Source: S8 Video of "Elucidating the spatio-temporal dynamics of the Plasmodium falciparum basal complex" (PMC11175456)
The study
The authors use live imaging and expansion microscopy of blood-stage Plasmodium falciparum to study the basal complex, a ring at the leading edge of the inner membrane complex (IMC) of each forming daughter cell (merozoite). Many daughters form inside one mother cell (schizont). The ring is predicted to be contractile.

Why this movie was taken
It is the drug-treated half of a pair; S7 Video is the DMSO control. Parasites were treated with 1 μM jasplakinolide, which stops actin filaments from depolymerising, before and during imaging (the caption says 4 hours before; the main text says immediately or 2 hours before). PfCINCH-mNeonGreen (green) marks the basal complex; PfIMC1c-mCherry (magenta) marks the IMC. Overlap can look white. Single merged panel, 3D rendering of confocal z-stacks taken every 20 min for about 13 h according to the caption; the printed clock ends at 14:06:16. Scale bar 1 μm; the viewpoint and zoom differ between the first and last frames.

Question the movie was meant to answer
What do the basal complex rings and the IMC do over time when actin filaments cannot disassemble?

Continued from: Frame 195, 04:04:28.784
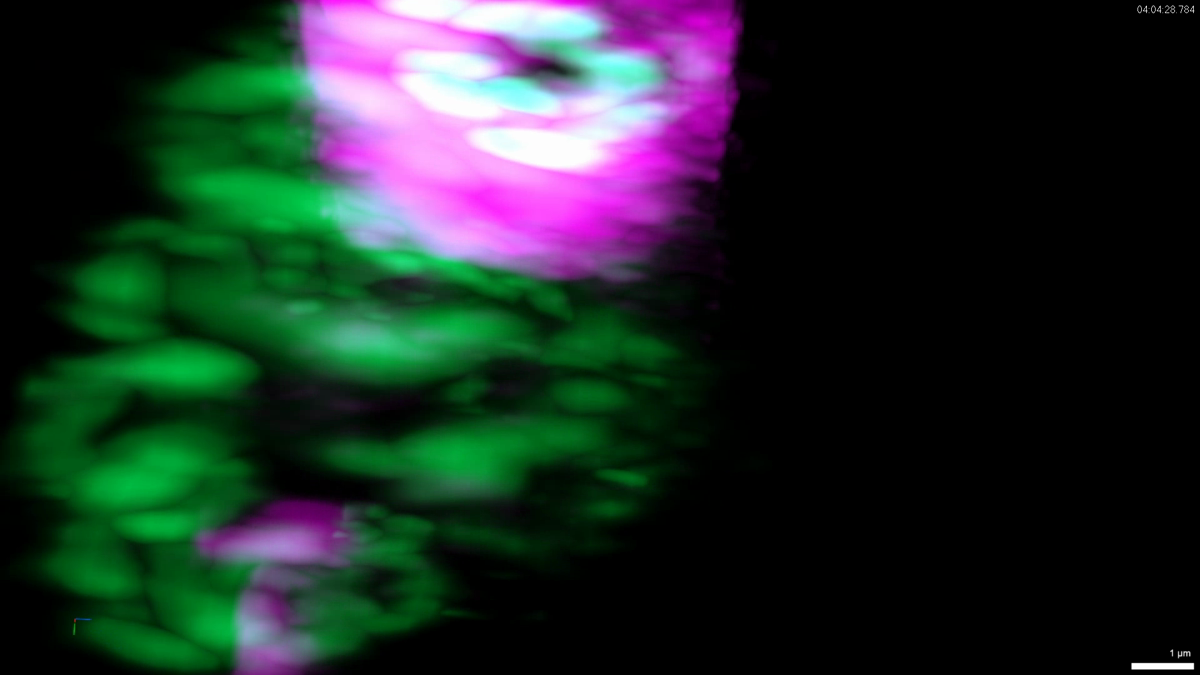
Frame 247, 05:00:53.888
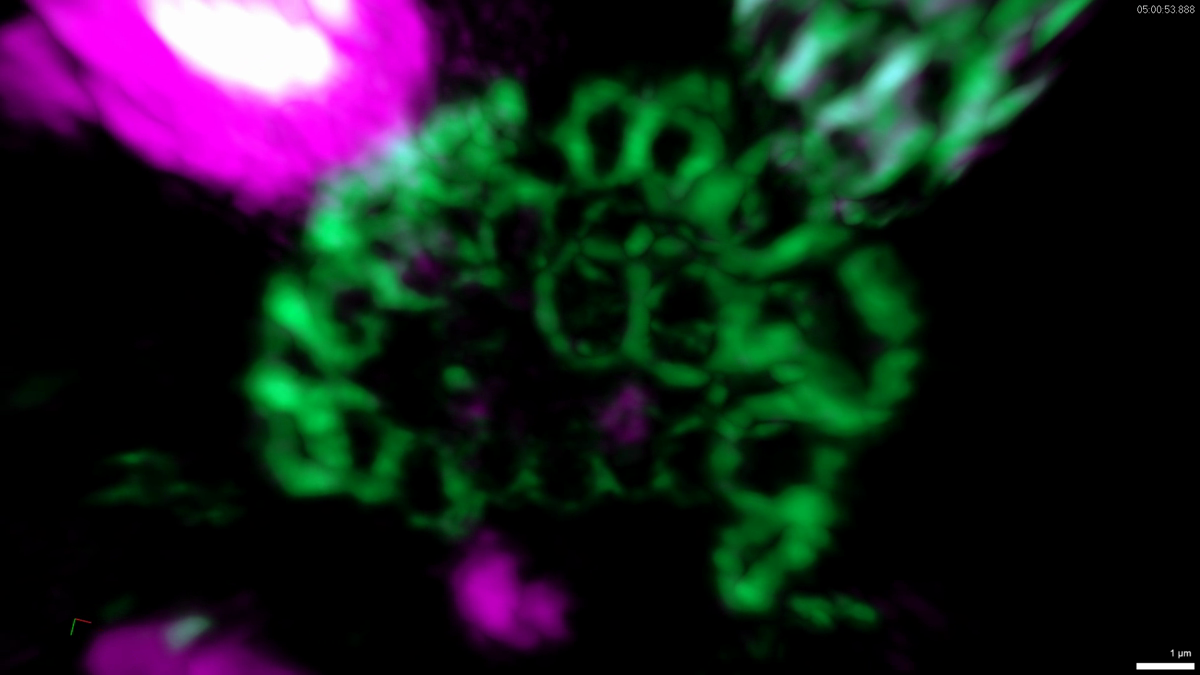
The study schizont's daughters keep their basal rings wide open at five hours, but the volume has turned right round, so the face now seen is the opposite one and most of these rings belong to different daughters. A neighbouring pair can probably be followed from 4:23 to 5:00, at about 1.6-2.0 µm rim to rim, against 1.0-1.2 µm for the rings measured on the first face. Smaller rings lie along this face's edge too, so daughters may differ in ring width, and growth during the turn cannot be separated from the change of daughters. The pair itself does not measurably widen between 4:42 and 5:00. At 4:23 its rings are rounded and just touching; by 5:00 they meet along a straight shared border, as expected if growing daughters press together. Their PfCINCH rims look thinner than those of many peripheral rings, possibly because the protein is spread over a longer circumference. Fine PfCINCH specks within and above them could be fragments or overlapping signal.

A second neighbour shows more PfIMC1c alongside its PfCINCH by 5:00, suggesting IMC assembly, though orientation could contribute. The strongly labelled neighbour's rings have merged into a saturated core, so its possible constriction remains unconfirmed. Jasplakinolide evidently has not prevented rings from becoming this wide.

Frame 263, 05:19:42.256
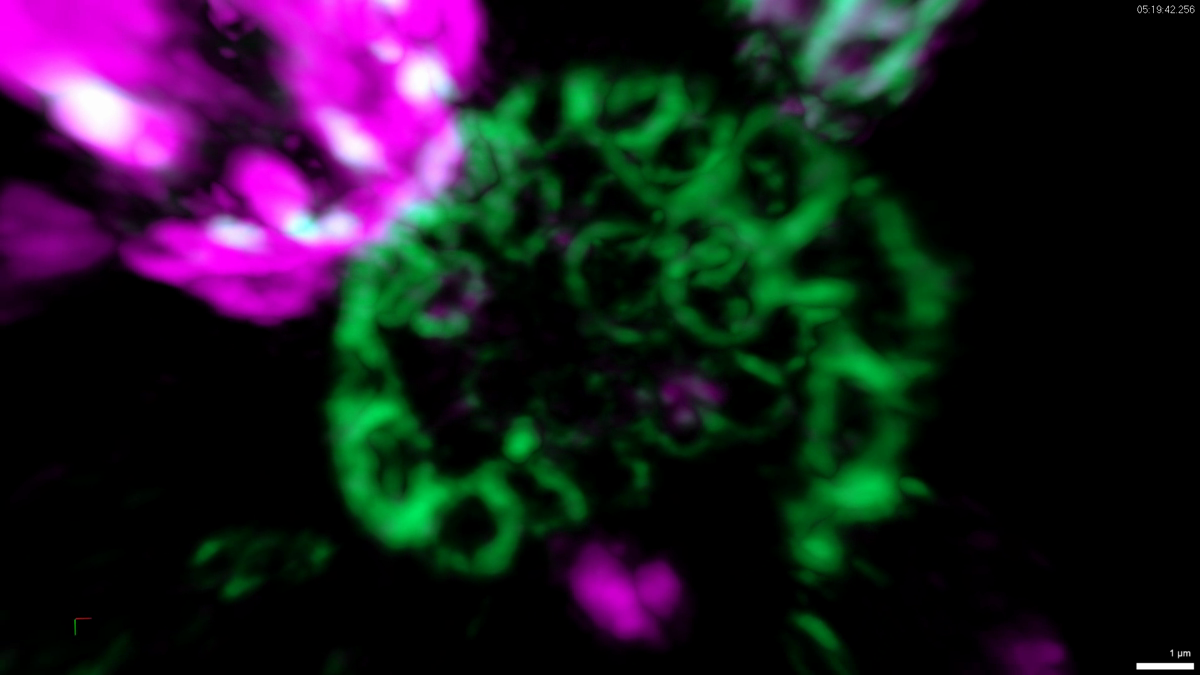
The strongly labelled neighbour has come apart into individual daughters, probably at or near egress, while the study schizont remains in its wide-ring phase. Within one 19-minute step, the neighbour's saturated core gives way to discrete PfIMC1c bodies separated by dark gaps. The clearest, about 1.5 µm long, is merozoite-sized and carries compact PfCINCH signal at one end, as expected of a closed basal ring; other bodies have similar bright spots. This strengthens the earlier candidate constriction and suggests that jasplakinolide at this dose does not prevent segmentation. However, I cannot resolve whether every ring closed or whether the daughters left the red cell; swelling of the vacuole before rupture could also spread them.

The study schizont's rings stay open at about 1-1.5 µm, with no coordinated narrowing. The central pair is still probably recognisable, but its straight shared border has rounded off, so I overstated the lasting compression between those daughters. The two parasites' different states fit asynchronous development better than a uniform drug block.

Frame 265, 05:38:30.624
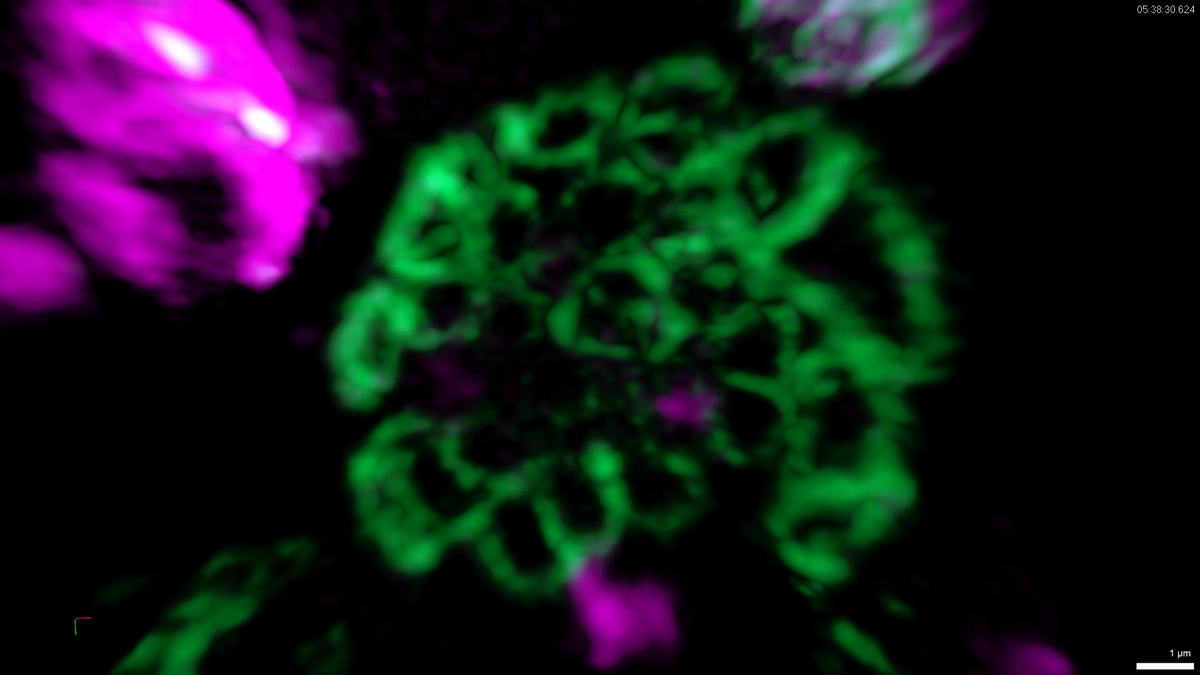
The study schizont's daughters keep their basal rings open at 5:38, still in the wide-ring phase. Along the left and lower flanks, a nearly continuous PfCINCH band now reads as discrete loops with clear gaps. Several lower rings have become elongated U-shapes about 1.3-1.5 µm wide, arranged around a sparsely labelled centre. Rings turning toward side view could explain this, as could daughters separating slightly at their edges. The central pair overlaps more and is harder to follow, but neither ring has clearly closed.

The strongly labelled neighbour has pulled away, leaving a gap of about a micrometre where it had touched the study schizont. Its PfIMC1c bodies remain grouped around a dark space, with only a few compact PfCINCH spots visible and no open ring. That supports completed constriction, but "at or near egress" was too strong: the daughters have not dispersed. They could be enclosed still, or released but clumped. The second neighbour's PfIMC1c now intermingles with its PfCINCH mesh, consistent with continuing IMC assembly.

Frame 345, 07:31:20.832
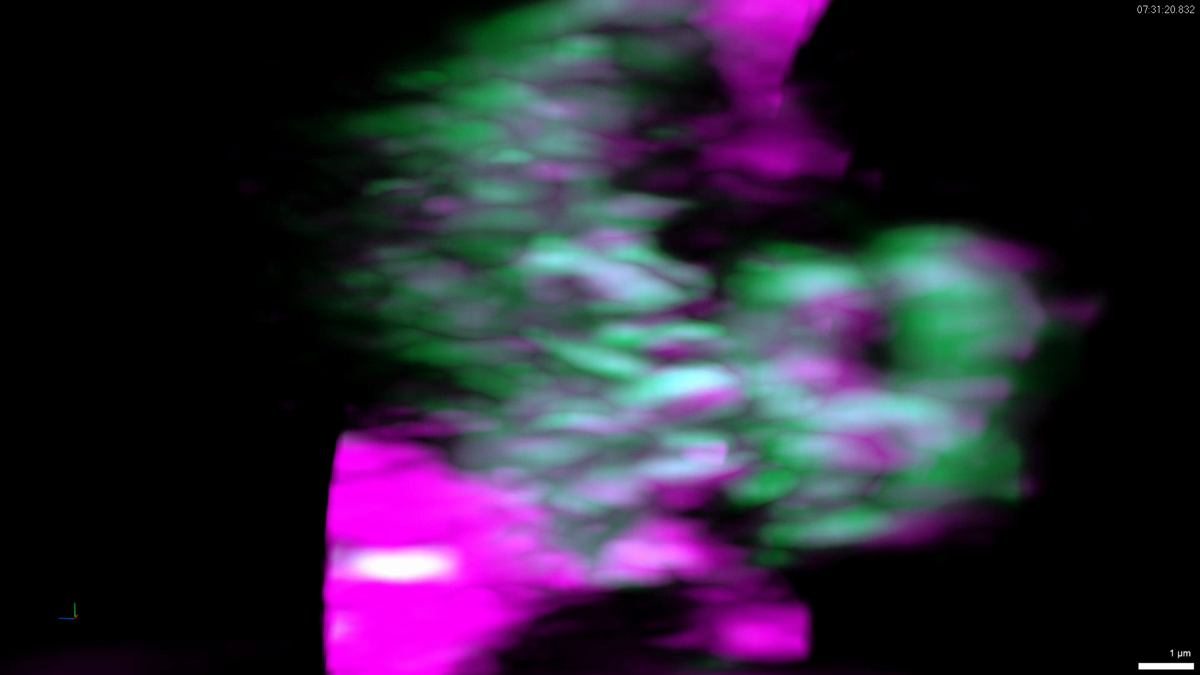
The study schizont's daughters now appear to be loading PfIMC1c onto their scaffolds while their basal rings stay open. PfCINCH rings are wide and almost free of PfIMC1c at 5:57. By 6:16 PfIMC1c faintly tints several rims, and by 7:12 it overlaps or borders most of them. Alveolin recruitment into the elongating IMC would explain this. The viewpoint turns heavily from 6:35, so reorientation may contribute, but PfIMC1c stayed faint through earlier views. At 7:12 openings of about 1-1.4 µm remain, so there is still no coordinated constriction. The side view at 7:31 cannot show closure.

A grainy PfIMC1c-channel patch enlarges near the schizont's centre at 6:16. It could be IMC material or autofluorescence from central hemozoin, the parasite's haem crystals.

The strongly labelled neighbour's dark space disappears by 5:57 and its PfIMC1c bodies stay clumped through 6:35, so its daughters had not dispersed an hour after they became distinguishable. Retention after segmentation is possible, but jasplakinolide's role in it is unproven.

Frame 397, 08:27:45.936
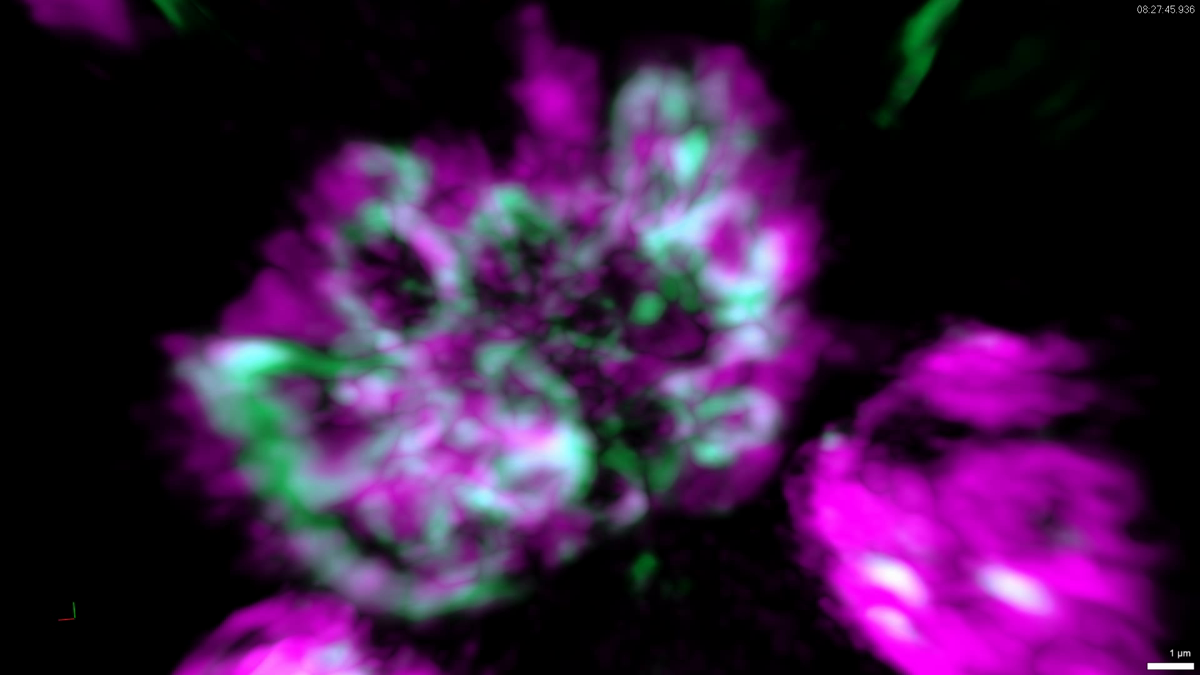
The study schizont's daughters now appear to be lengthening their IMC behind basal rings that remain open. Once the volume returns to face-on, PfIMC1c forms a thin, patchy fringe outside the PfCINCH rings at 7:50. It becomes nearly continuous by 8:09 and scalloped by 8:27, with lobes about 1 µm deep or more. The viewpoint changes little across these steps and the intensely labelled neighbour does not brighten, which strengthens the case for real PfIMC1c loading over reorientation. Each lobe is probably one daughter's apical scaffold, with its basal ring leading inward, the layout the strongly labelled neighbour showed hours earlier.

The clearest rings still enclose openings of about 0.9-1.7 µm. On one flank, a dense PfCINCH and PfIMC1c mesh replaces several distinct openings by 8:27; overlap, tilt or early narrowing could each explain it, and I cannot follow any ring closing. Jasplakinolide therefore appears compatible with IMC growth, while its effect on constriction in this schizont remains open.

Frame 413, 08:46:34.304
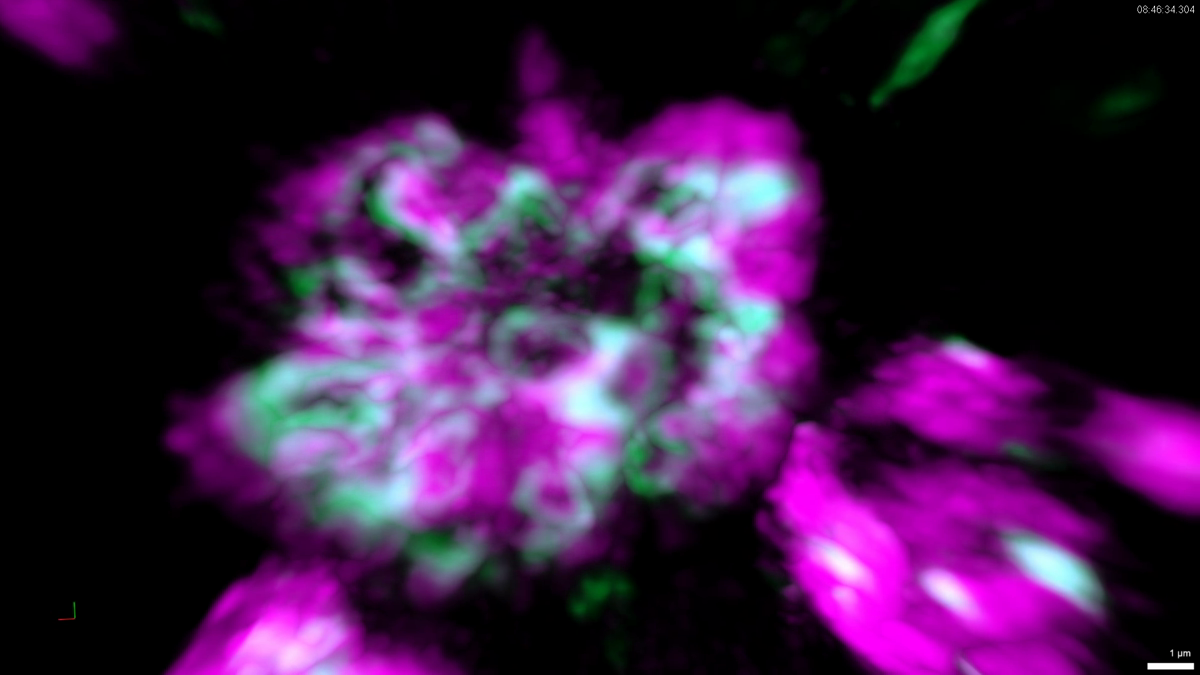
The study schizont's daughters keep adding PfIMC1c to their scaffolds, and some basal rings may be starting to narrow. In one time step the PfIMC1c fringe brightens, most clearly in a smooth lobe about 1 µm deep on the upper right flank, which supports continued IMC growth. A central ring still encloses an elongated opening, narrowest at about 0.8 µm, but a ring on the lower margin has an opening nearer 0.7 µm, filled with PfIMC1c, and compact PfCINCH-rich patches now sit along the right flank. The long PfCINCH arc on the lower left has broken into shorter, folded loops. Early constriction would fit, but the parasite has rearranged, so tilt and overlap remain possible, and I cannot match these rings to wider predecessors.

In the segmented neighbour, PfCINCH remains in compact spots without open centres, one newly bright. That is consistent with closed basal rings, though the spots are blurred. The second neighbour is now strong in PfIMC1c too, but where it reaches into view its PfCINCH is still a lobed mesh with small gaps, so its rings are not all closed. The mixed stages still argue against a uniform jasplakinolide arrest.

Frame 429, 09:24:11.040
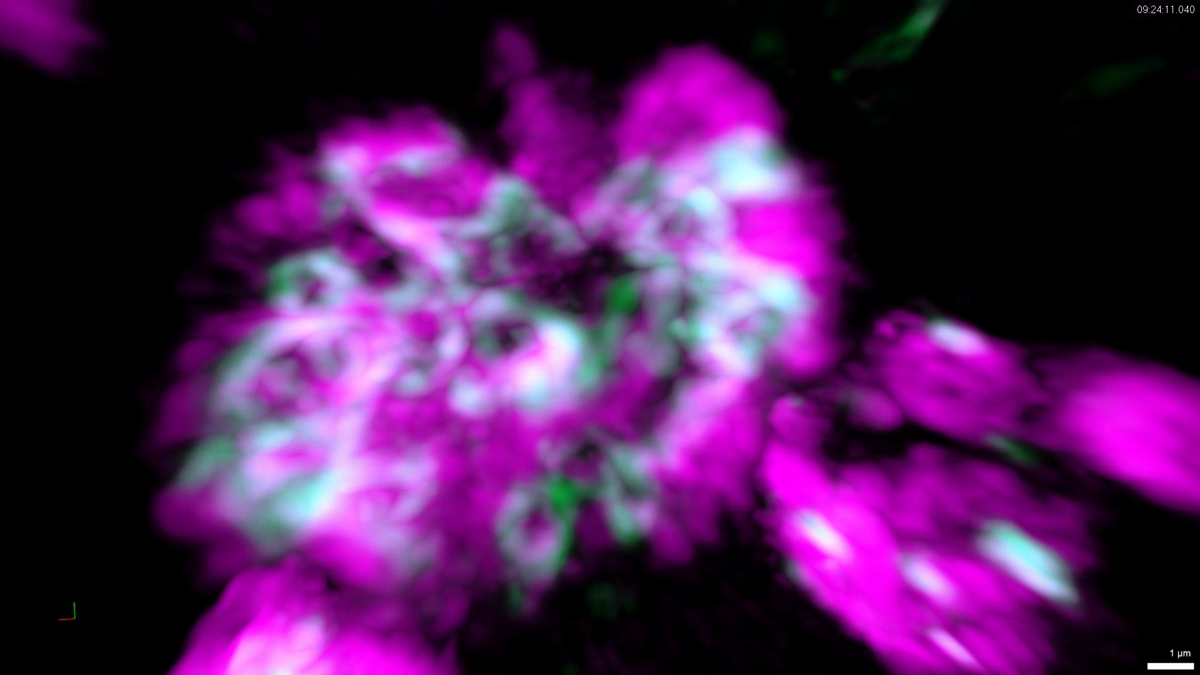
The study schizont's daughters go on lengthening their IMC, while most resolvable basal rings remain open. The PfIMC1c lobe at the upper right projects farther beyond its PfCINCH band at each step, deepening from roughly 1.5 to 2 µm or more. PfIMC1c also brightens across much of the schizont, as expected of continued alveolin loading, though some rotation may exaggerate the lobe.

The lower-margin ring I flagged as possibly narrowing probably persists through both steps, with an opening still about 0.7-1 µm, so it gives no support for progressive constriction. The central ring's opening may be slightly smaller, but one side is thickened by overlapping signal. A compact body carrying both markers appears beside it at 9:05 and lasts to 9:24; it could be a closed ring, but no open predecessor is traceable. On the left flank, a PfCINCH patch instead resolves into a small open ring, a reminder that compact signal need not mean closure.

The segmented neighbour's daughters stay clumped, with little-changed compact PfCINCH spots.

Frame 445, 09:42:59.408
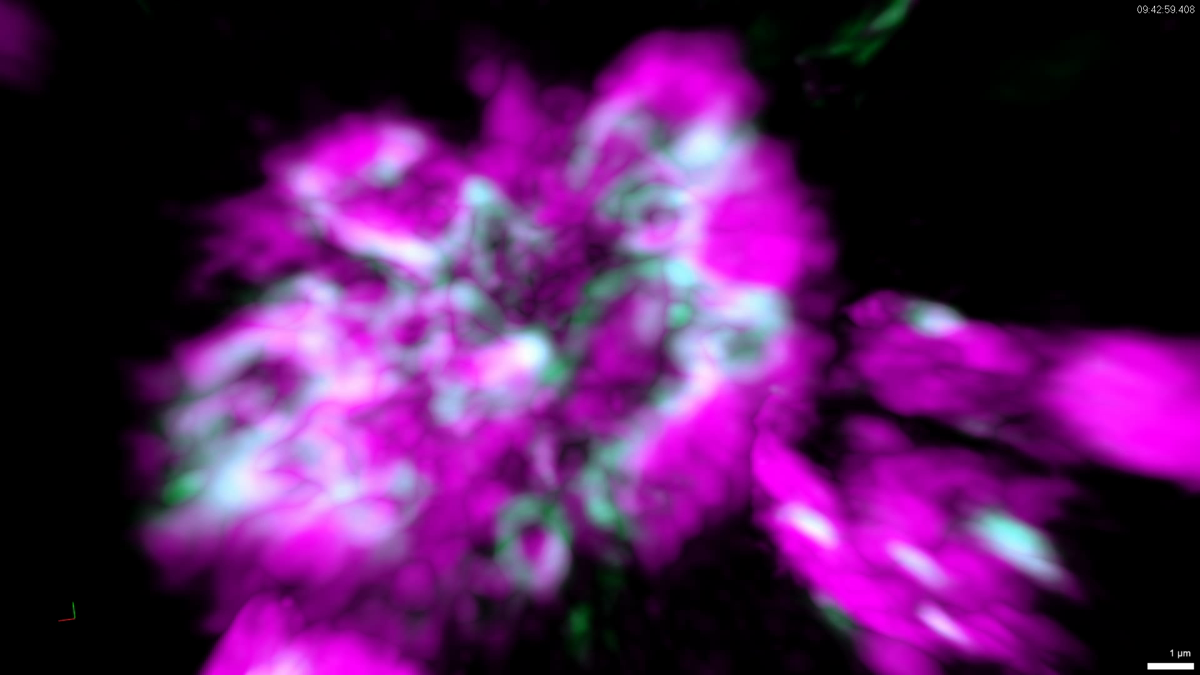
The study schizont's daughters keep enlarging their PfIMC1c scaffolds, and several basal rings still show no closure. The view stayed nearly fixed until the clock advanced, so the rearrangement belongs to the parasite. PfIMC1c now forms brighter, smoother lobes along the right and lower-right flank, outside the PfCINCH band, as expected if alveolin loading continues behind the rings.

The lower-margin ring persists into a further step as an almost complete loop. It stays about 1.3 µm rim to rim around an opening of roughly 0.6 by 0.8 µm, much as at 9:05, so it shows no steady constriction yet. On the right flank, blurred PfCINCH patches now resolve into two small rings, so some compact signal I considered possible narrowing was probably tilt or overlap.

The central ring is the exception: its opening had become smaller by 9:24, and now its PfCINCH loop is gone, replaced by a folded, bright wedge. Because the loop itself has changed, PfIMC1c filling the hole cannot explain this; the ring has either tipped edge-on or begun to collapse.

The segmented neighbour's daughters remain clumped, their PfCINCH spots slightly reshaped but still compact.

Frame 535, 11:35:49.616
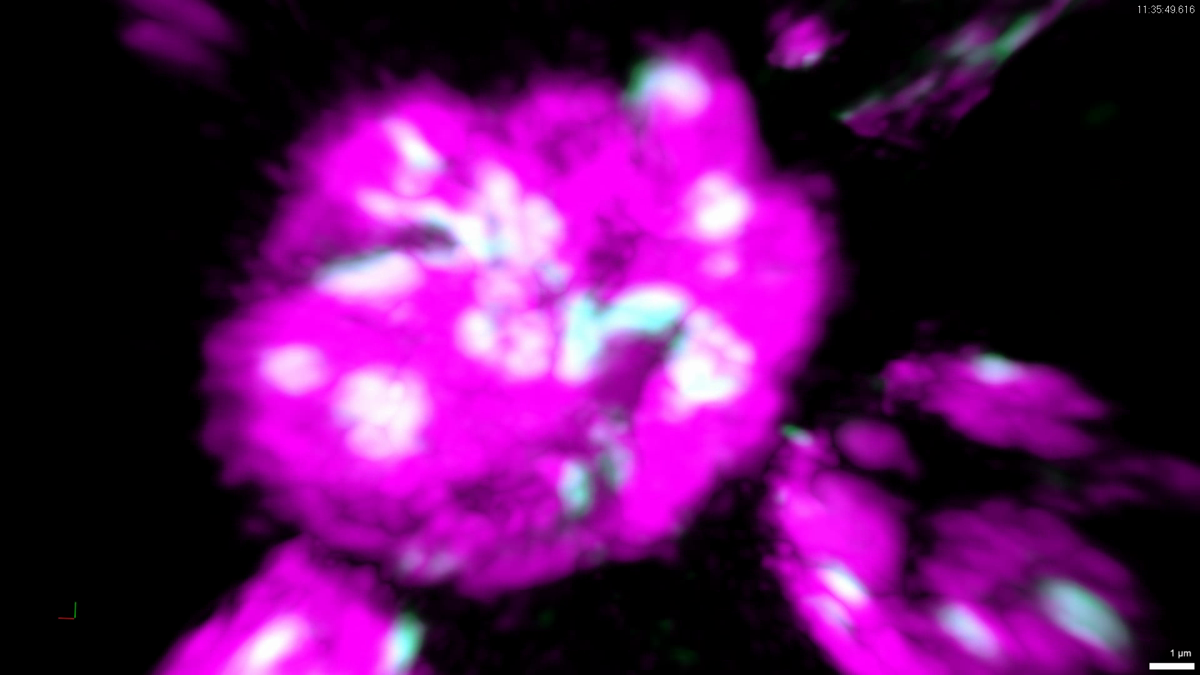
The study schizont's daughters now constrict their basal rings, more than ten hours after imaging began and with jasplakinolide present. PfCINCH shifts from open loops to compact, filled patches mainly between 10:20 and 11:17, covering about half its former area by 11:36, while PfIMC1c brightens until the lobes merge. The best traceable case is the lower-margin daughter: its ring, steady at about 1.3 µm rim to rim until 9:43, narrows to about 1.1 µm at 10:01 and 0.9 µm with only a slit at 10:20, has no measurable hole by 10:39, and is a compact body by 11:17. The ring beside it shrinks in step. The uppermost daughter agrees: its hollow arch at 10:39 is smaller at 10:58 and a compact cap about 1.5 µm across by 11:17. Two patches also replace the looped mesh on the lower left.

PfCINCH itself, not just the merged view, loses its openings, but holes below the resolution limit would be missed and some patches may be several rings. A broad PfCINCH arch near the centre and a slit-like structure to its upper left remain, so daughters either differ in timing or close incompletely.

The second neighbour, whose PfCINCH was still a mesh at 9:24, shows separate compact PfCINCH bodies by 11:17, so its rings have probably closed as well. In the segmented neighbour, a small PfIMC1c body becomes distinct, suggesting slight loosening.

